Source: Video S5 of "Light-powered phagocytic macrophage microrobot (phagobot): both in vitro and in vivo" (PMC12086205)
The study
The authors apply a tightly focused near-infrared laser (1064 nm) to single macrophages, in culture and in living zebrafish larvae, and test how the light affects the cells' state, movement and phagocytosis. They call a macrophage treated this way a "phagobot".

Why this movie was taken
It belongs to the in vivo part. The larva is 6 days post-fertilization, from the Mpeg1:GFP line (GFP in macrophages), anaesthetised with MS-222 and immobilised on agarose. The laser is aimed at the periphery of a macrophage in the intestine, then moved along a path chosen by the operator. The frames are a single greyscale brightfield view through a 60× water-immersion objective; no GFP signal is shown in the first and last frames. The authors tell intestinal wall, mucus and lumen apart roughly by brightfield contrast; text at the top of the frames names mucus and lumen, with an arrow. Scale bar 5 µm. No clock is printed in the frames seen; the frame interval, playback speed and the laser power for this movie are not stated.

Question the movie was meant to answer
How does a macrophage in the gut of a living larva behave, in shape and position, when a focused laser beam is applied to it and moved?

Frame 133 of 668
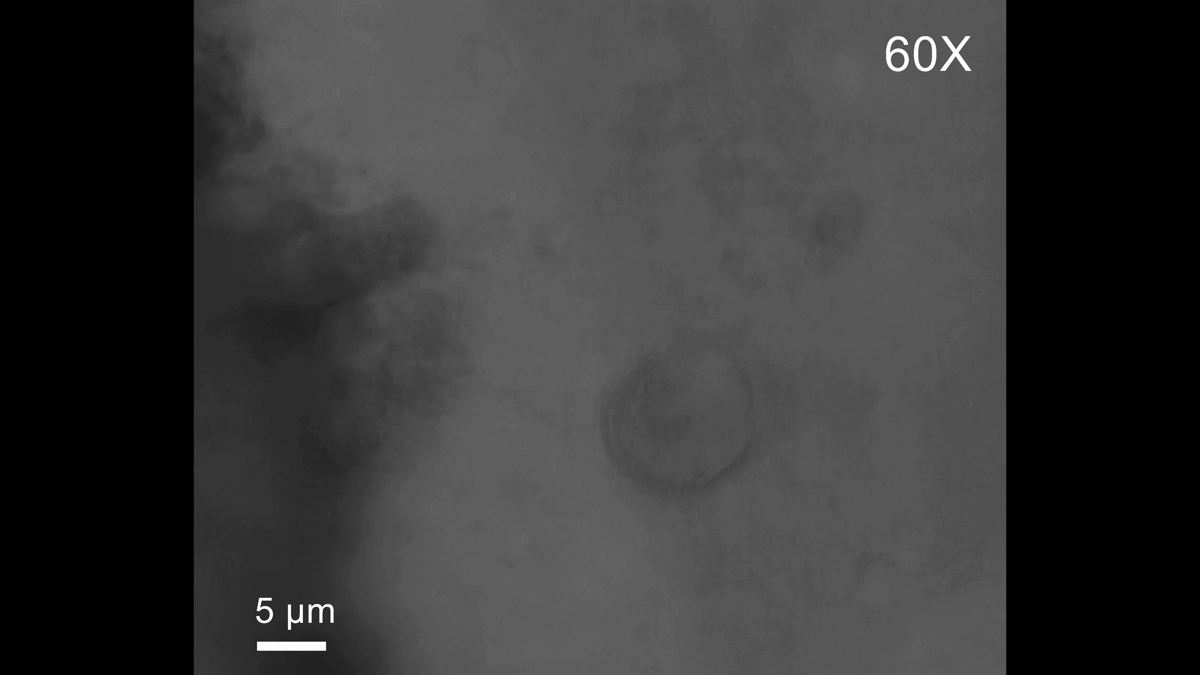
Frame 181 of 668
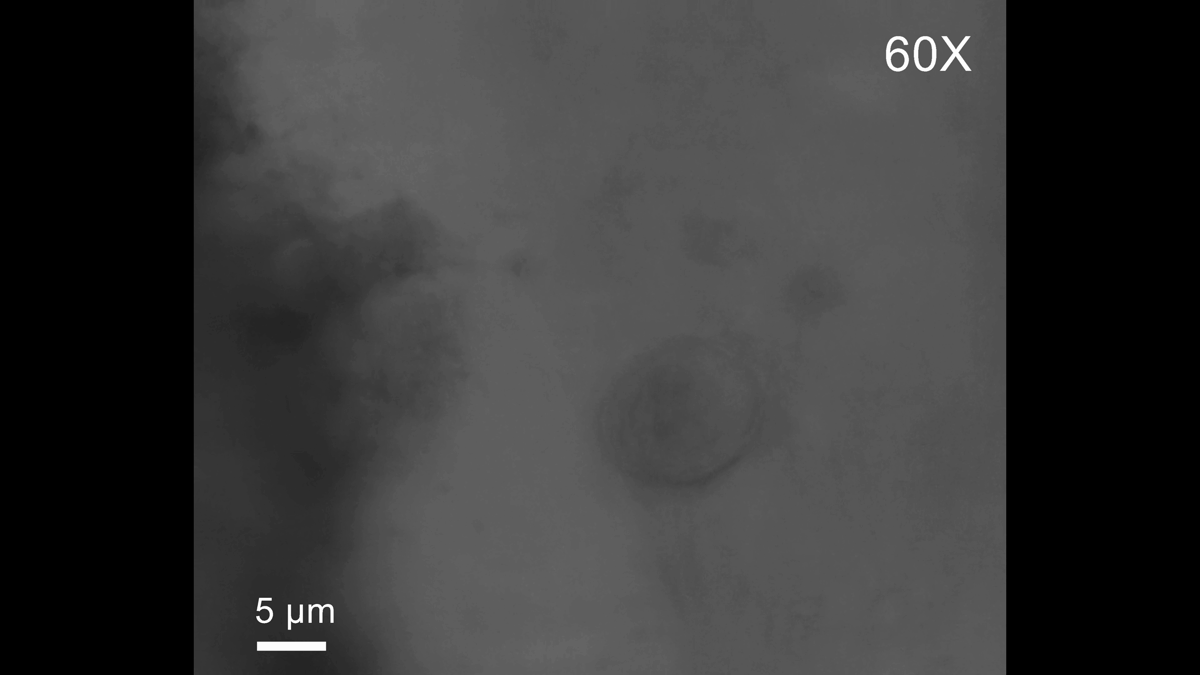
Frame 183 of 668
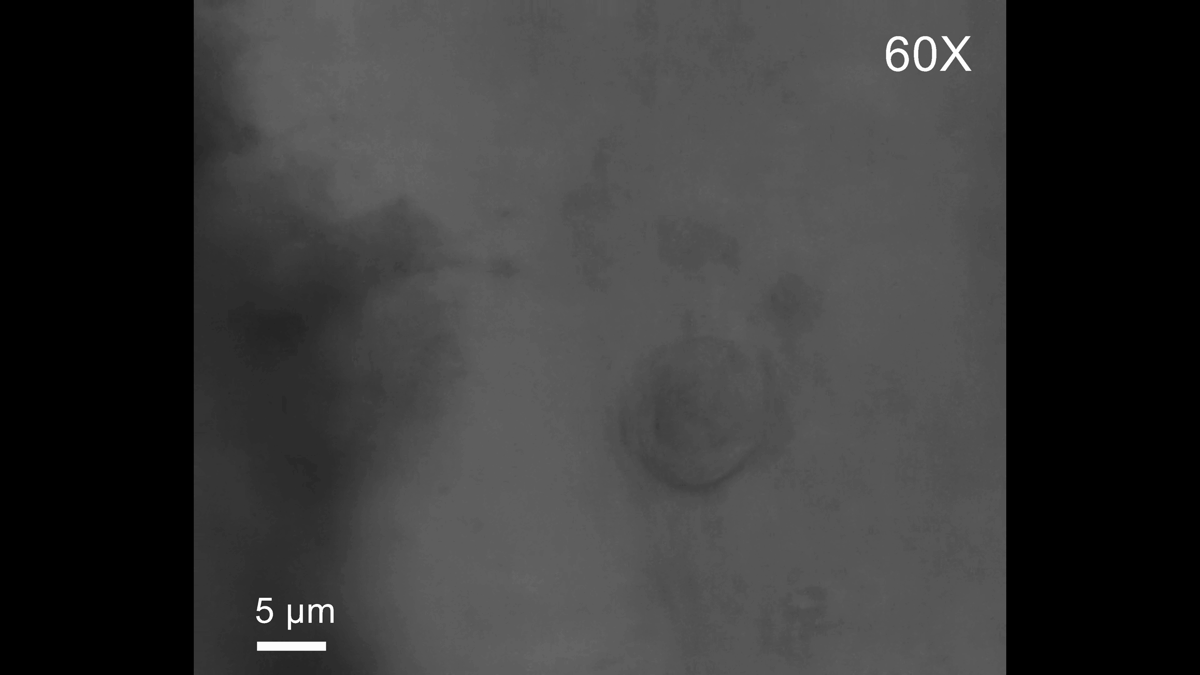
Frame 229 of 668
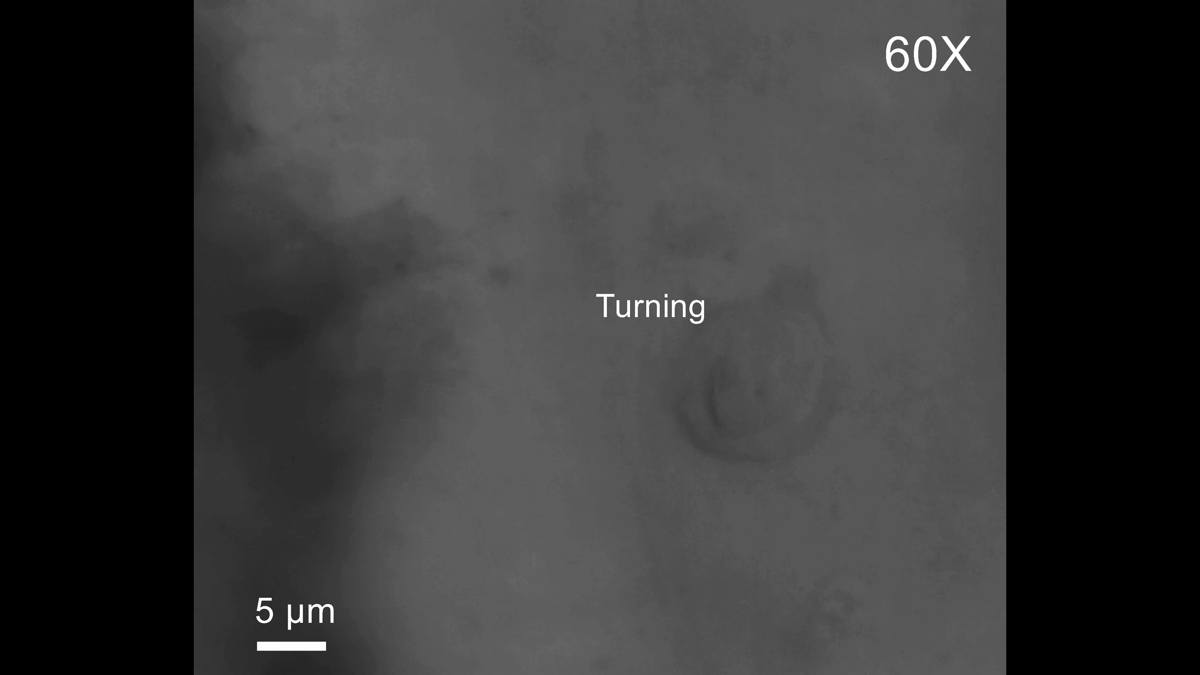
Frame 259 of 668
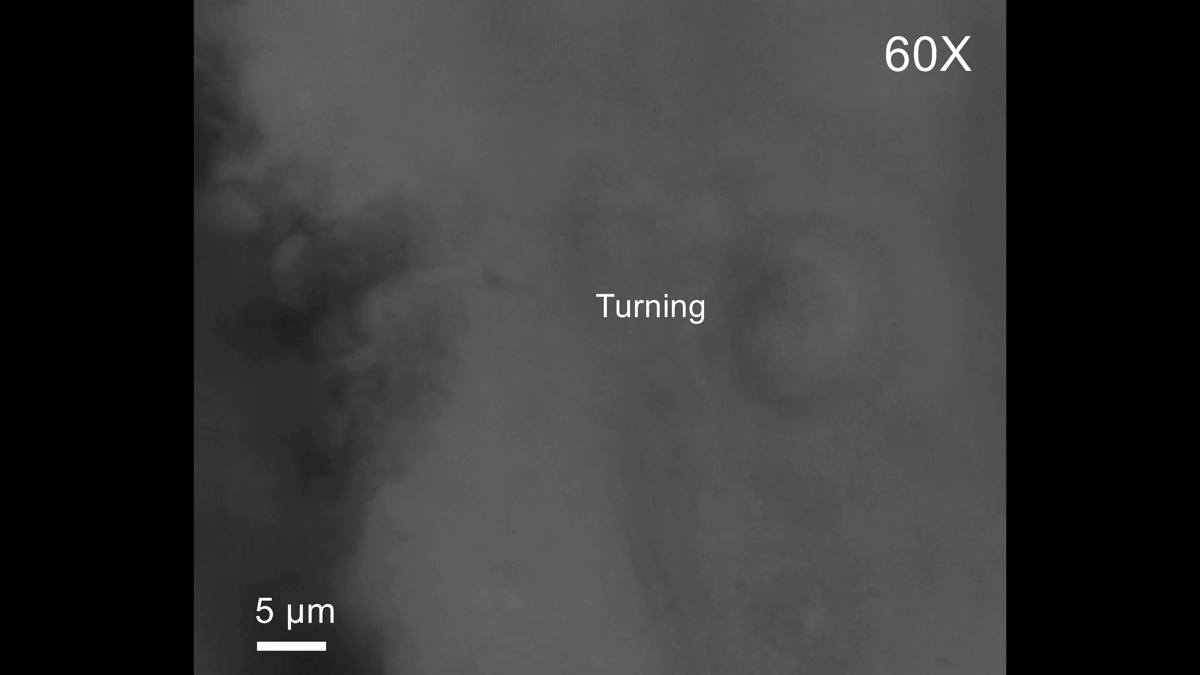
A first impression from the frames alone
A strand behind the departing cell appears to become a lasting, tilting interface that the cell re-crosses at the end. Seen: a faint strand lies just behind the cell at about 142-183. It stays as the cell leaves (194-246), broadens into a band (259-337), and is later continuous with a clear edge between paler wall-side and greyer material. That edge is nearly parallel to the wall at first, is oblique by about 455-525, and is a thin sharp line at 647-665. At the end, extrapolating the line suggests the cell lies on or across it. The notes called the strand probable mucus and reported no boundary crossing, without treating the later edge as the same structure. Inference: it may be the mucus-lumen interface, or mucus drawn out by the cell, with its upper part leaning wallward as the cell returns. If so, it would give the mucus-to-lumen question a visible landmark and show that towing a cell deforms the mucus. Refocusing could instead reveal a pre-existing fold, and continuity between strand and edge is not proven.

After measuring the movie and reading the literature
Gut edge behind towed macrophage is not its wake
In this one movie a lasting pale-to-grey edge in the fish gut appears at an abrupt jump while the towed macrophage hardly moves, and leans about 5 degrees more only late and far from the cell; the paper already draws such a mucus-lumen border and the two crossings.

The tests that would settle cause cannot be run: there is no empty-trap or no-laser recording, z-stack or mucus stain, and this is one cell in one larva.

The question was whether a macrophage pulled from the gut mucus leaves a strand that becomes a tilting mucus-lumen interface, which it re-crosses.

A boundary is really there. From frame 133 to the end a pale wall-side zone meets a greyer lumen-side zone along a line with a faint double strand. Extrapolated, the line passes through the cell at the end, with pale material touching the cell only on its wall side.

Its supposed birth behind the cell is not supported. A pale-to-grey step was already present farther lumenward. In the one main jump, at about frames 127-135, the edge moves 48-87 px in five of six definitions, or 2.8-5.6 um after subtracting a wall step; the sixth, steepest slope, puts its largest step elsewhere. Lumen texture is replaced while wall texture is kept, and the cell looks nearly still by eye. Wall sharpness barely changes, so refocusing is not proven; a time cut or sudden content shift would do as well. None of these is a strand growing behind a moving cell.

A tilt does exist, but late. The angle is about 12-13 degrees at 263-351, no higher at 417-501, and about 17 degrees from 561 on; all six definitions agree in sign and a synthetic shear is recovered. My earlier single-threshold fit had missed this. The change from about 501 to 611 is gradual, with nearly constant wall sharpness and a still wall, so it is probably real movement. It comes from the lower end moving lumenward, by 0.4-3.1 um depending on definition, about 35 um from the cell and against the cell's direction. That is not the wallward lean of the upper part that was proposed, and it argues against direct drag. Indirect effects remain possible, and ordinary gut movement is an untested alternative. The outward-leg drift is too weak to help either side.

The thin final line coincides with refocusing of the wall, but the general link between line depth and sharpness is weak.

The source paper already names the mucus-lumen border by contrast and draws it, leaning the same way, with both crossings. It uses one fixed line and does not mention a strand or shift. Figs S9-S11 and Fig. 1 add nothing on this. The nearest other paper opened shows tethers behind trapped particles in zebrafish vessels, not mucus. What is left is a small caution: the border moved a little in this single recording.

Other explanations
1. Mucus drawn out or tilted by the towed cell (about 8%). For: strand directly below the cell at 133-179; late tilt coincides with the return leg. Against: abrupt onset with little cell movement; runs along the wall through the lower field, not the tow path; late motion is far from and opposite to the cell. An indirect effect through displaced contents is not excluded.
2. Macrophage retraction fibre or tether (about 2%). For: tethers behind pulled particles are known in zebrafish. Against: it outlasts departure and marks a background change.
3. Real gut-content movement independent of the cell as the whole story, including the jump (about 15%). For: gradual 501-611 shift with the wall still; the paper mentions continuous peristalsis. Against: a few-px wall shift accompanies the 129-135 jump, which suits a cut or stage movement; no untouched-gut recording.
4. Tilt only from focus: not favoured. Angle against wall sharpness rho 0.22, and the late tilt came at nearly constant wall sharpness. The strand's thinner look at 647-665 does coincide with wall refocusing, but the overall ridge-depth/sharpness link is weak (rho -0.24, p 0.02; 3 late samples) and sharp-wall frames 135-147 have a shallow ridge.

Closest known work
PMC12086205 (source, opened): same cell, border and crossings; differs in using one fixed border. Left as new: only that the border shifts in this movie.
PMC4802177 (opened at passages): optical trapping in living zebrafish, tethers behind pulled particles and macrophages in vessels; no gut or mucus border.
PMC8821699 (search abstract only): larval zebrafish gut movements; no towing.
PMC12388072 (search abstract only): optical-tweezers microrheology review; general background.

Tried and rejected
- My first fit (fixed threshold) suggested no net tilt; six definitions with a sheared-image control showed a late rise, so that claim is withdrawn.
- My first drift figure of 2-3 um was for a single threshold; it is 0.4-3.1 um across definitions.
- Dark-ridge angle showed no trend (rho -0.06, p 0.60) but scatters by about 6 deg, too noisy to exclude a 5-deg tilt.
- Circle tracking of the cell was too weak (scores about 0.3); cell stillness at the jump is by eye.
- Kymographs are contaminated by cell and text in upper bands.
- Fig. 5c could not be overlaid. A check returned nothing; rerun as 29.

